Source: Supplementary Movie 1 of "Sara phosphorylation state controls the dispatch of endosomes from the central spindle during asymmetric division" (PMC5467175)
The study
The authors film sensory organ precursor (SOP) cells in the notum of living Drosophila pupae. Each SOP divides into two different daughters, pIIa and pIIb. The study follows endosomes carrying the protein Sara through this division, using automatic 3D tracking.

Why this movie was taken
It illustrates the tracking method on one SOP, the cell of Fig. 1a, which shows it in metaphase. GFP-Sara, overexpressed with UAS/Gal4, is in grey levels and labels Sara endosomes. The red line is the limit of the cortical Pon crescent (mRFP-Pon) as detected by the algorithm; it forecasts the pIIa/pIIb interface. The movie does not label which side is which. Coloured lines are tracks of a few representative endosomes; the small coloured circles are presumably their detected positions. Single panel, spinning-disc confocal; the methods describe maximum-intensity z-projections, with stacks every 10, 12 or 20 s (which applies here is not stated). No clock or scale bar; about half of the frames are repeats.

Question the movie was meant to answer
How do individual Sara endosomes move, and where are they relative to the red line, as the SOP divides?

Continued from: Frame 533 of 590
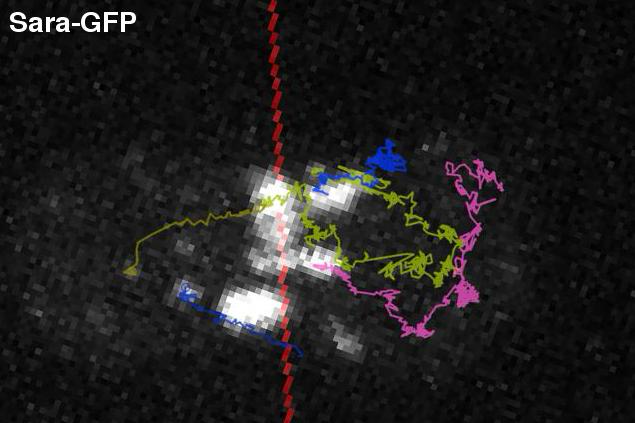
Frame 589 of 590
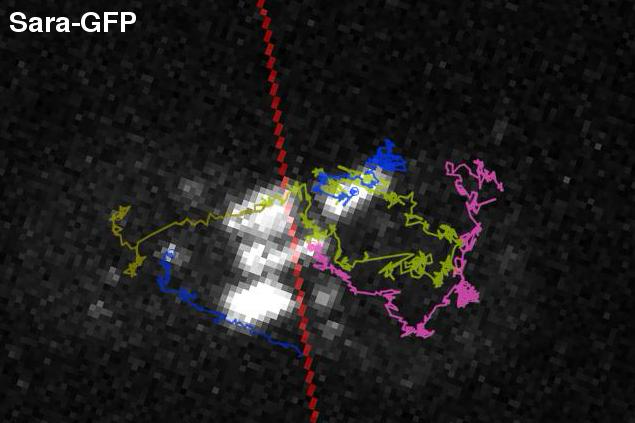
The SOP ends the movie in cytokinesis, with a deepening furrow and sorting of Sara endosomes still incomplete. Elongation has levelled off, and the waist shown by diffuse GFP-Sara narrows until it is about a quarter narrower than the two lobes, but the daughters are not separated. The file breaks into three bodies and shortens as the upper cluster moves inward, probably from central spindle compaction and the constricting furrow.

For most of the interval, limit and furrow coincide and the bright central signal is split almost evenly, about 50-60% toward the initially sparser half. The final, larger bias appears when the limit tilts in one step while the furrow stays put, so it is mainly a change in the limit, with a small late step of the upper and middle bodies. One elongated bright cluster remains in the other half.

The two tracked leavers stay in the sparser half. After pausing, both turn and move parallel to the division plane, one toward mid-height and the other past it, suggesting that outward runs give way to local movement. Across the limit, one tracked endosome creeps inward without crossing, a faint one approaches then stalls, and the bright cluster's tracked spot shifts outward. In earlier work, SOP endosomes finish leaving the central spindle well after the furrow appears [PMC11006876], so this unresolved state is expected. The sparser half may be pIIa.

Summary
In earlier work, Klp98A carries Sara endosomes onto the anaphase central spindle, and asymmetric spindle microtubules bias their exit toward pIIa, along with the Notch and Delta they contain. The movie has no clock, so times are frame numbers. From frames 1 to about 360, the SOP is rounded and its endosomes jostle, circle beneath the cortex and sometimes run, crossing the Pon limit both ways (153–231) without net sorting. Scattered puncta give way to fewer, brighter patches. Inward movement broadens near 385. From about 430, the cell outline, visible in diffuse GFP-Sara, lengthens, mostly at the pole of the initially sparser half, reaching about half as long again by 505. Endosomes converge on mid-cell meanwhile and line up across it (469–533), probably on a central spindle. A shallow waist appears near 505 and is clear by 533. A few faint endosomes leave for the sparser half (from about 475). At the end the furrow is deep but incomplete, and most bright endosomes are still beside the division plane. Spindle and chromosomes are unlabelled, but elongation and furrowing show anaphase and cytokinesis directly.

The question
The movie answers partly. Individual Sara endosomes first move locally and irregularly, with occasional straight, probably motor-driven runs, on both sides of the Pon limit (1–359). They then approach mid-cell (385–469) and form a file near the limit (about 533). The clearest tracked exits enter the initially sparser half. The best is a fast run near 525; others partly ride on elongation. No tracked exit enters the other half, but the tracks are a selection and untracked faint endosomes lie near both poles. The limit coincides with the furrow from about 529, yet between about 451 and 480 it lies well off the cell's middle, so side changes then are not sorting. Bright central signal is split about 50–60% toward the sparser half until the limit tilts at the end, raising the share to about 70%. The sparser half may be pIIa, but the sides are unlabelled. Endosomes in SOPs finish leaving well after the furrow appears [PMC11006876], so final inheritance is not shown.

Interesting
1. Many peripheral endosomes circle in the same sense on both flanks, by roughly 30–45° between 47 and 207, while the Pon limit turns by a net of only about 8°. This could reflect cortical or cytoplasmic flow, a turning spindle, or motor transport along astral microtubules. The shared direction is fairly sure, the amount and cause are not. Co-image spindle poles and cortical myosin, then perturb microtubules or actin.

2. Detected puncta fall by about a third or more between 1 and 120, and patches brighten later, all before convergence. Clustering or fusion could reduce the number of units to be sorted. Some patches later separate, favouring loose contact in those cases. Confidence is moderate, because depth, display saturation and overexpression could contribute. Test with endogenously tagged Sara, two-colour content mixing and super-resolution imaging.

3. Faint endosomes make the clearest exits, while the large mass merely follows the cell's middle and stays by the division plane (481–589). Large clusters may be held by opposing motors or drag. Confidence is low, from few tracks in one cell. Relate exit speed, corrected for elongation, to endosome intensity across many SOPs, with and without Klp98A.

